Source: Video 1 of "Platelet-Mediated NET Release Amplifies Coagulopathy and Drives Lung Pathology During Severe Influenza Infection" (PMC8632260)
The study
The authors use resonant-scanning confocal intravital microscopy (25x water objective) on the lungs of anaesthetised, ventilated mice, with the left lobe held by a suction window, to study neutrophils, platelets and thrombin in influenza A virus (IAV) infection.

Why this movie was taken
It is part of the basic description of the infection model. C57Bl/6 mice received 250 PFU of IAV (A/PR/8/34, H1N1) intranasally and were imaged 5 days later. Neutrophils are red (intravenous BV421-conjugated anti-Ly6G); no other marker is described for this movie. The file seems to hold clips one after another: the last frame is labelled "IAV"; the first has no visible label and is probably an uninfected control, but this is not stated. A clock is printed (00:00:00.000 in the first frame, 00:03:17.982 in the last) and probably restarts between clips. Scale bars are 50 µm, but their pixel lengths differ, so magnification is not identical.

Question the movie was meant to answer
How do the number, distribution and behaviour of neutrophils in the lung compare between the conditions shown?

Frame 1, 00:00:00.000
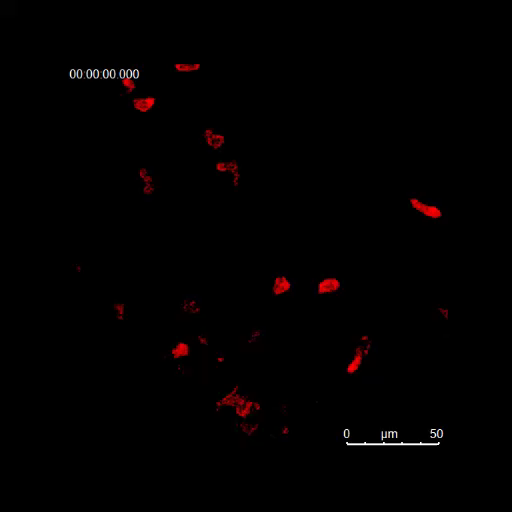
The lung's alveolar capillary bed is a dense mesh of vessels wrapped around air sacs, and it normally holds a standing pool of neutrophils. Known from other work, lung capillaries are often under 5 µm across, narrower than a neutrophil (PMC12126238), so the cells must deform to pass; they stall, squeeze onward or crawl along the endothelium, which lets them survey the blood-air barrier. During influenza, infected epithelium and resident macrophages release chemokines that recruit more neutrophils, which can defend the tissue but also damage it. The experiment asks how infection changes their number, placement and movement.

Here, in what is probably an uninfected lung, neutrophils are sparse: roughly twenty Ly6G-labelled cells or parts of cells lie across about 205 µm, mostly singly, with one small group that may be two or three touching cells. Some are compact, about 10 µm across, while one is drawn out to about 20 µm by 7 µm, as expected of a cell moulded by a capillary or polarised for crawling. Dim, patchy cells probably lie partly outside the optical section. Vessels and airspaces are unlabelled, so intravascular position is inferred, partly from the intravenous antibody. A single frame cannot separate stalled from crawling or flowing cells.

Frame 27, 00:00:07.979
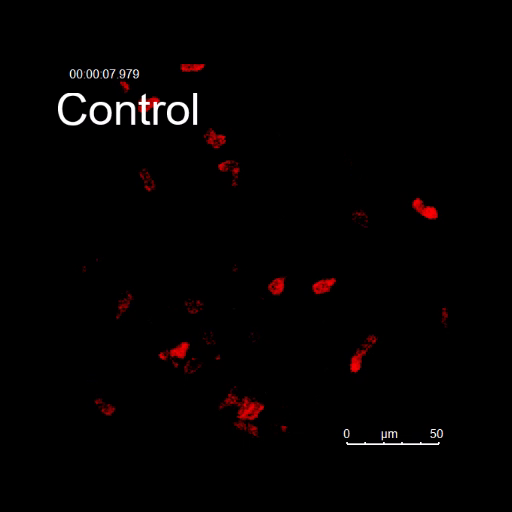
Most neutrophils in this lung, now labelled as the control, are being held in the microcirculation while a few pass through. About 8 s on, nearly all the original cells keep their positions relative to their neighbours, so they are not moving freely with the blood. Narrow capillaries, adhesion or both could hold them. Slow crawling is not excluded: at the roughly 6 µm/min reported for neutrophils in mouse lung (PMC13419584), a cell would advance less than 1 µm. The long cell with a dim tail appears to stretch and shorten repeatedly, but ventilation shifting the optical section explains this as well as shape change.

Against this held pool, one neutrophil seems to cross about 40 µm within 0.4 s, just before 2 s, and is then gone. Another stops near the bent, elongated cell at 3.2 s, waits about 2 s, then hops through several intermediate positions, up to 28 µm per 0.4 s, and comes to rest about 47 µm from its first stop. There it is dimmer and remains to the end of the interval. That stepwise path makes a single cell likely, carried by blood at tens of µm/s and caught again, probably by a tight segment or adhesion. A third appears near the field's edge after 6 s and is still there.

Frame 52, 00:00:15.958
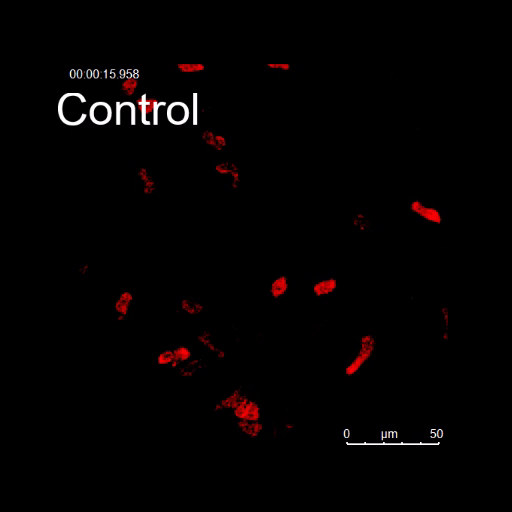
Blood flow is still exchanging a few neutrophils while the held pool stays in place. The neutrophil that had stopped near the field's edge leaves abruptly: within 0.4 s a bright cell lies about 32 µm away, and 0.4 s later it is gone too. At 8.8 s another appears and, if it is the same cell in the next two views, covers about 40 µm and then 19 µm in successive 0.4 s steps before lodging at the border of the field, where it remains for at least 6 s. It was carried at up to about 100 µm/s and then caught. Such stop-and-go transit fits a cell meeting successive tight capillary segments, though adhesion could also arrest it. The dim neutrophil that arrived at 6.8 s also stays, so some new arrests last.

Among the retained cells, one bright body beside a faint fragment becomes two similarly bright lobes about 9 µm apart. This could be a single neutrophil passing through a constriction, or two neighbours. Because other fixed cells also brighten or dim, a slight depth shift may explain it, and directed crawling is still not evident.

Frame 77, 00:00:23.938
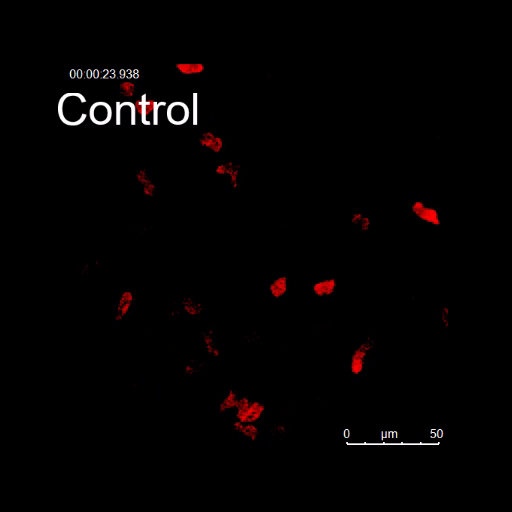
One neutrophil that had been held in place since the start now squeezes through and is released, so retention here can be temporary. Its two lobes are joined by a bridge at about 17 s, then draw apart from roughly 10 to 13 µm as the bridge thins. The leading lobe advances several micrometres while the rear lags, and both vanish together within 0.4 s of 21.5 s. In that same next view a bright neutrophil appears about 40 µm away, cut off by the border of the field, and then it too is gone. If this is the released cell, it left at about 100 µm/s. The joint disappearance favours one cell deforming through a narrow segment over two neighbours, and weakens my earlier depth-shift explanation, because dim cells beside it remain. Probably pressure from blood flow drove the leading end forward and swept the cell away once its rear cleared. The leading end moved at about 1 µm/s, fast for crawling.

The neutrophil caught at the field's border also goes, after about 13 s in which it slid some 7 µm; where it went is unseen. Most other neutrophils stay in place.

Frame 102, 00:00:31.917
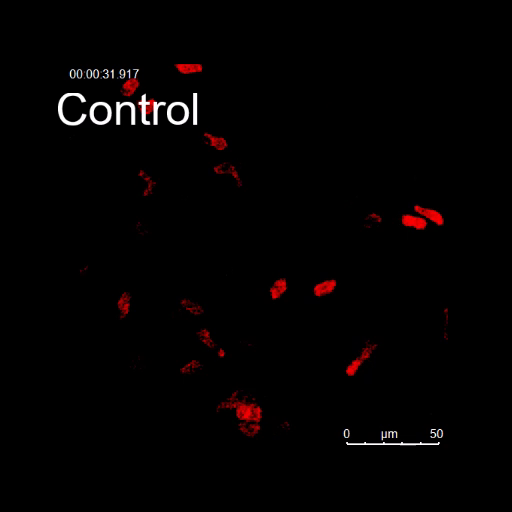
A new neutrophil enters the field and comes to rest beside an already retained, elongated cell. It appears at the field's edge at 27.9 s and moves in bursts: about 15 and then 27 µm in successive 0.4 s steps, a near-halt from 29.1 to 29.9 s, then another 26 µm in 0.4 s, so at least 65 µm/s. From 30.3 s it lies against the retained cell and advances only about 4 µm in 1.6 s. It first heads away from the retained cell, then doubles back, a bent route expected of a cell carried through branching capillaries around airspaces. The repeated sharp slowing suggests tight segments, adhesion or obstruction by its neighbour, which the Ly6G label alone cannot separate.

The dim neutrophil nearby, held since it arrived at 6.8 s, slips about 6 µm toward this pair at 29.9 s, probably squeezing onward, although a depth shift could contribute. Most others hold position. Some fixed cells lengthen and round up together at an apparent rhythm of about 1 Hz, which supports ventilation or heartbeat moving the tissue rather than independent shape change; the true rate may differ, because frames come only every 0.4 s.

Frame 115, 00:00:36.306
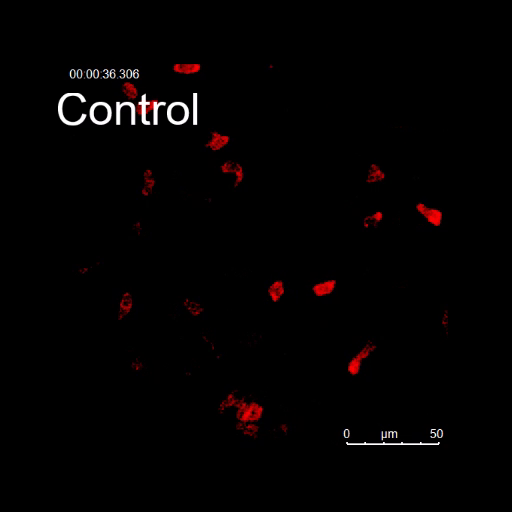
The neutrophil that had come to rest beside its elongated neighbour was only pausing: it leaves within 0.4 s of 32.3 s, while that neighbour stays. So the stop lasted about 2 s, and a tight segment or momentary obstruction explains it better than firm adhesion.

Blood flow is delivering several cells in quick succession. As the paused neutrophil goes, two others appear about 40 and 48 µm away on either side, and either could be that cell, implying about 100 µm/s or more. One of them creeps about 6 µm in 1.6 s, then disappears within 0.4 s, a slow squeeze followed by release like the earlier two-lobed cell. Stopping places are also being reused: a neutrophil lodges at the same point on the field's border where another had sat for about 13 s, but leaves in under 1 s. The local capillary path probably sets where cells stop, while each cell's stiffness, adhesion or driving pressure may set for how long. Another stops just above the dim retained cell at 35.5 s and stays for at least 0.8 s.

That dim cell, which seemed to squeeze onward, brightens and remains, now held for 29 s. Two other faint neutrophils fade almost in place, so they probably leave the optical section rather than being swept away. Most of the brighter held cells remain.

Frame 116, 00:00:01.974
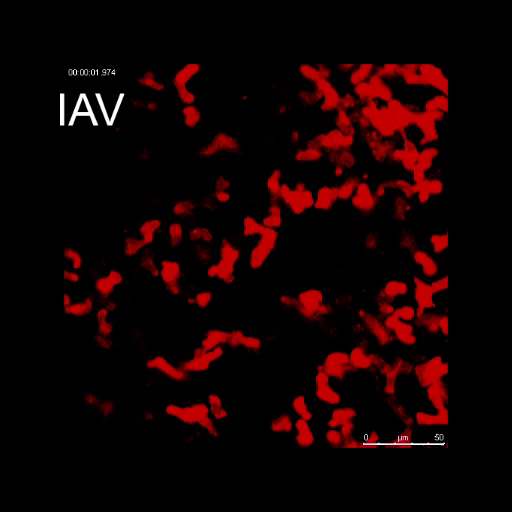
In this IAV-infected lung, neutrophils have accumulated heavily in the alveolar walls. This is a separate field, not the control lung changing. In a field about a third larger in area, the roughly twenty cells of the control give way to at least several tens of Ly6G-labelled bodies, many touching and too bright to count singly. Label covers about a fifth of the field, against about 2% in the control, although display settings may differ.

The cells are unevenly placed. They merge into a continuous mass more than 50 µm long on one side, remain more separate on the other, and elsewhere line up end to end around dark, rounded spaces about 30–70 µm across. These spaces are probably airspaces, with neutrophils packed along the septal capillaries between them. Patchy infection and local chemokine release could explain the unevenness, as could how the section cuts the tissue.

Crowding may obstruct capillaries, but flow is unlabelled. Some cells may also have crossed into tissue, since intravenous antibody can leak through an inflamed barrier. Behaviour cannot be judged from this first view.

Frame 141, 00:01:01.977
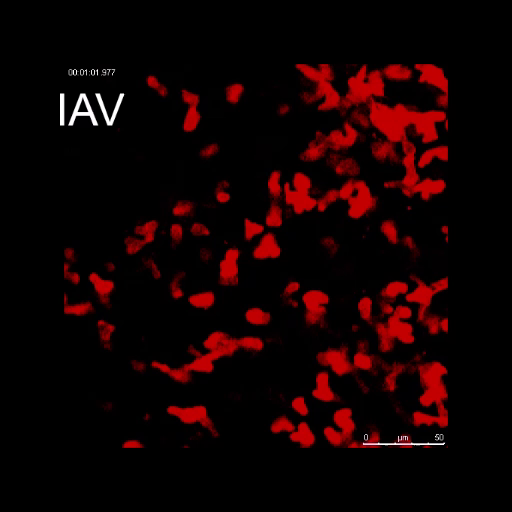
Most neutrophils in the infected lung are held in place, but some rearrange or move on where they are held. Over a minute, the dense mass and most clusters persist. One abrupt change between 32 and 34 s affects nearly the whole field at once, so a depth shift probably explains much of it, including the parting of a joined pair beneath the mass and two neutrophils that come into view then and stay. Outside that step, the row bordering the large dark space regroups into two lobed clumps from 34 to 62 s, a long cell below it separates from its neighbour and shortens from over 20 to about 16 µm, and a narrow strand of label forms beneath the mass. These gradual changes fit crawling or active deformation better than ventilation.

Exchange continues too. One cell is gone by 10 s. Within the large dark space a neutrophil advances about 23 µm between 34 and 50 s, in bursts of roughly 8–11 µm with pauses between. That is far faster than the crawling of about 6 µm/min reported in mouse lung (PMC13419584), so flow probably pushed it through successive narrow segments, and the space may not be a single airspace, as I suggested. Frames here come 2–4 s apart, against 0.4 s in the control, so fast transits would be missed and their apparent scarcity proves nothing.

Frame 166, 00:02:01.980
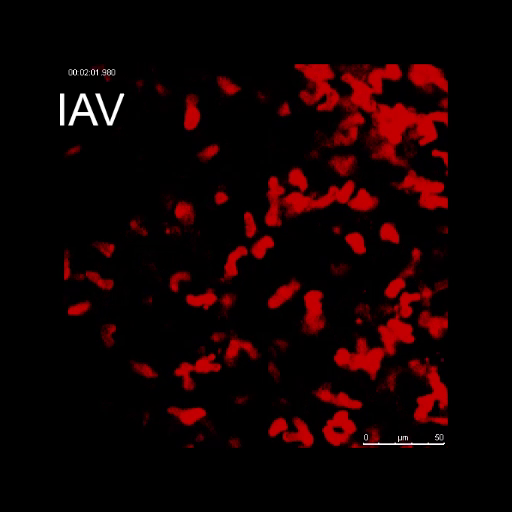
Neutrophils in the infected lung stay lodged for minutes while slowly remodelling, yet single cells still break away and are caught again. One bulges from the chain bordering the large dark space, comes free by 1:06, moves about 10 µm further by 1:14 and then stays put to 2:02. At over 1 µm/s it outpaced ordinary crawling, so flow probably pushed it until a tight segment or adhesion stopped it.

Another neutrophil, compact since it came into view, thins to a strip about 20 by 6 µm at 1:16 and is gone by 1:18, when a bright cell appears about 40 µm away in that view only. If they are the same, it squeezed free and travelled at 20 µm/s or more, much like the release in the control. Beside the column-shaped neutrophil in the centre, a fragment is replaced by 1:14 by a cell about 25 µm long that stays to 2:02; the compact cell was still in place then, so this is a different cell, either newly arrived or newly in the section.

Contacts keep changing: two neighbours close into one clump, a continuous chain gradually breaks into separate bodies, and by 1:38 neutrophils curl into a ring, perhaps around a small unlabelled structure. Many scattered cells change together between 1:58 and 2:02, so I attribute much of that late reshuffle to a depth shift. The dense mass persists.

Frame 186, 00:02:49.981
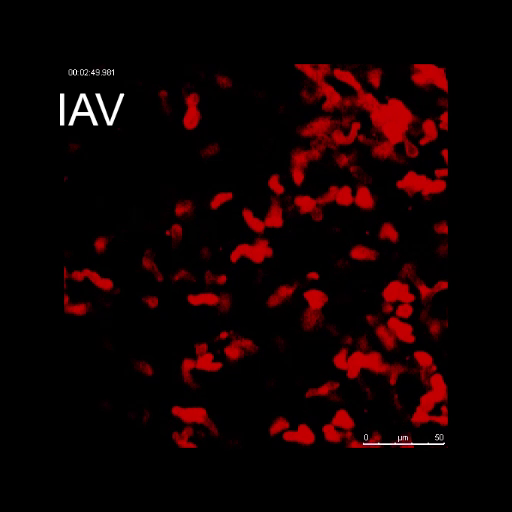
The infected lung is still trapping neutrophils, and some of those it holds now look as if they crawl. Beside the dense mass, a body about 30 µm long, perhaps two cells in single file, arrives between 2:22 and 2:26. By 2:30 part of it seems to have shifted about 20 µm and abuts a retained cell, where it stays for at least 20 s. Flow probably carried it in, and tight segments or adhesion stopped it. Two other cells seen at 2:08 are gone by 2:18, so not every stop lasts.

Below the chain, one neutrophil moves about 8 µm in two stages, roughly half by 2:10 and the rest after 2:30, and by 2:50 has re-extended along a new axis, while its neighbour barely moves. That pace of about 10 µm/min and its selectivity favour active crawling; neutrophils in mouse lung have been measured at about 6 µm/min (PMC13419584). Two central cells stay joined after meeting. The ring I described opens into two bodies by 2:42, so it was probably neighbours enclosing a gap. Dim, hollow cell outlines fit surface Ly6G label. Fading on the sparse side suggests some depth drift.

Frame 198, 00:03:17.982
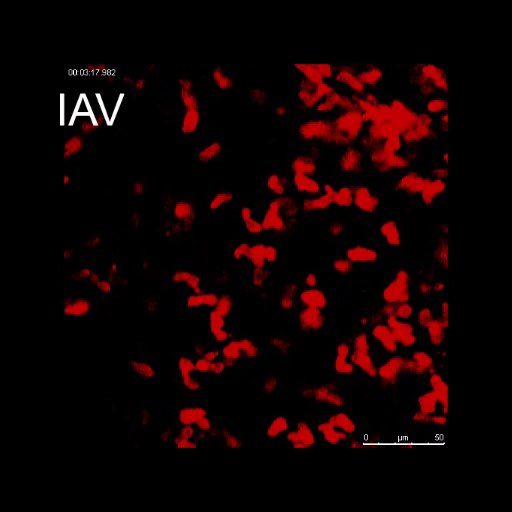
Even in this crowded infected lung, a neutrophil can break free of its neighbours. At 2:50 a dim, hollow-looking neutrophil lies against the left end of the chain, where it had been faintly visible since about 2:22; by 2:54 it has moved about 10 µm away, still joined by a thin strand, perhaps a stretched trailing membrane. At 2:56 the strand no longer reaches the chain. At 2:58 a teardrop-shaped cell sits about 25 µm further on, its tail pointing back toward the chain, and by 3:02 it is gone. The tail makes a single cell likely. Blood flow probably pulled it loose and carried it; this pace exceeds ordinary crawling. So some arrest is reversible here, as in the control.

Trapping continues as well: between 3:08 and 3:10 an elongated body about 25 µm long appears against a retained central cell and stays to 3:18. Most neutrophils stay held until 3:04. At 3:04–3:06 and again at 3:10–3:14, scattered cells brighten, fade or change outline together, including on the sparse side, so depth shifts probably dominate, even where the lower-right clump splits and new partners appear. The new arrival falls between those two steps, so flow is the likelier source. The dense mass persists. The two fields together show more, clustered and largely retained neutrophils during infection, without resolving adhesion from obstruction.

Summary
The lung's capillary bed holds a standing pool of neutrophils that exchanges with the blood. In other work, these capillaries are often narrower than the cells (PMC12126238), so passage requires deformation. In the control field (0–36 s), roughly twenty neutrophils were visible, mostly single, and most kept their places. Others passed in hops of tens of µm/s, up to about 100 µm/s, with stops between, which suggests transport by blood flow; one that arrived at 6.8 s stayed to the end. One held, two-lobed cell stretched from about 17 s and was gone within 0.4 s of 21.5 s, probably squeezed free.

In the separate IAV field (about 2 s to 3:18), neutrophils were far more numerous, chained around probable airspaces and merged into a dense mass that persisted throughout. Most stayed held while changing shape and contacts. Some moved in bursts of about 1 µm/s (34–50 s) or left the chain and lodged again (1:04–1:14), some arrived (2:22–2:26, 3:08–3:10), one seemed to crawl (2:02–2:50), and one apparently broke free (2:50–2:58). Shared changes at 32–34 s, 1:58–2:02, 3:04–3:06 and 3:10–3:14 probably include depth shifts. Infection probably increases recruitment, retention or both.

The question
Partly answered. Number and distribution differ plainly: the control frames at 0, 24 and 36 s show sparse, mostly single neutrophils covering about 2% of the field, whereas the IAV frames at 2 s, 2:02 and 3:18 show crowding, chains and a dense mass covering roughly 18–21%, far more than a field one third larger could explain. Display settings may differ, and another control field from the same study (Video 2) has about thirty bodies, some in rows, covering about 6%, so control density varies. Behaviour is less clear. Both lungs mostly hold their neutrophils, release some and catch new ones. New arrests lasted at least 29 s in the control and at least 48 s with IAV, but the control lasts only 36 s, so durations cannot be compared. Frames come every 0.4 s in the control and every 2–4 s with IAV, so slow crawling could be missed in one and fast transit in the other. One field per condition in this movie gives no measure of variation between mice or regions.

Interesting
1. The control two-lobed neutrophil narrowed at a bridge before vanishing (17–22 s), and a bright cell then appeared about 40 µm away for one view. Release may depend on how easily the cell deforms. I am moderately confident it was one cell. Test: label plasma and endothelium, image fast volumes, and stiffen neutrophils or block integrins.

2. The infected field's dense mass persisted beside sparser tissue. It could mark a local infection focus, or neutrophils plugging capillaries and reducing flow. The clustering is clear; its cause is a guess. Test: map viral antigen and chemokines, track fluorescent plasma or red cells through the mass, and check with vessel labels whether the cells are intravascular.

3. A neutrophil leaving the IAV chain remained joined by a thin strand (2:54), then appeared further on as a teardrop with its tail toward the chain (2:58). This could be a membrane tether or trailing uropod under shear, leaving fragments behind. Confidence is moderate that it is one cell, low for the tether. Test: faster imaging with a membrane reporter, with and without integrin or selectin blockade.

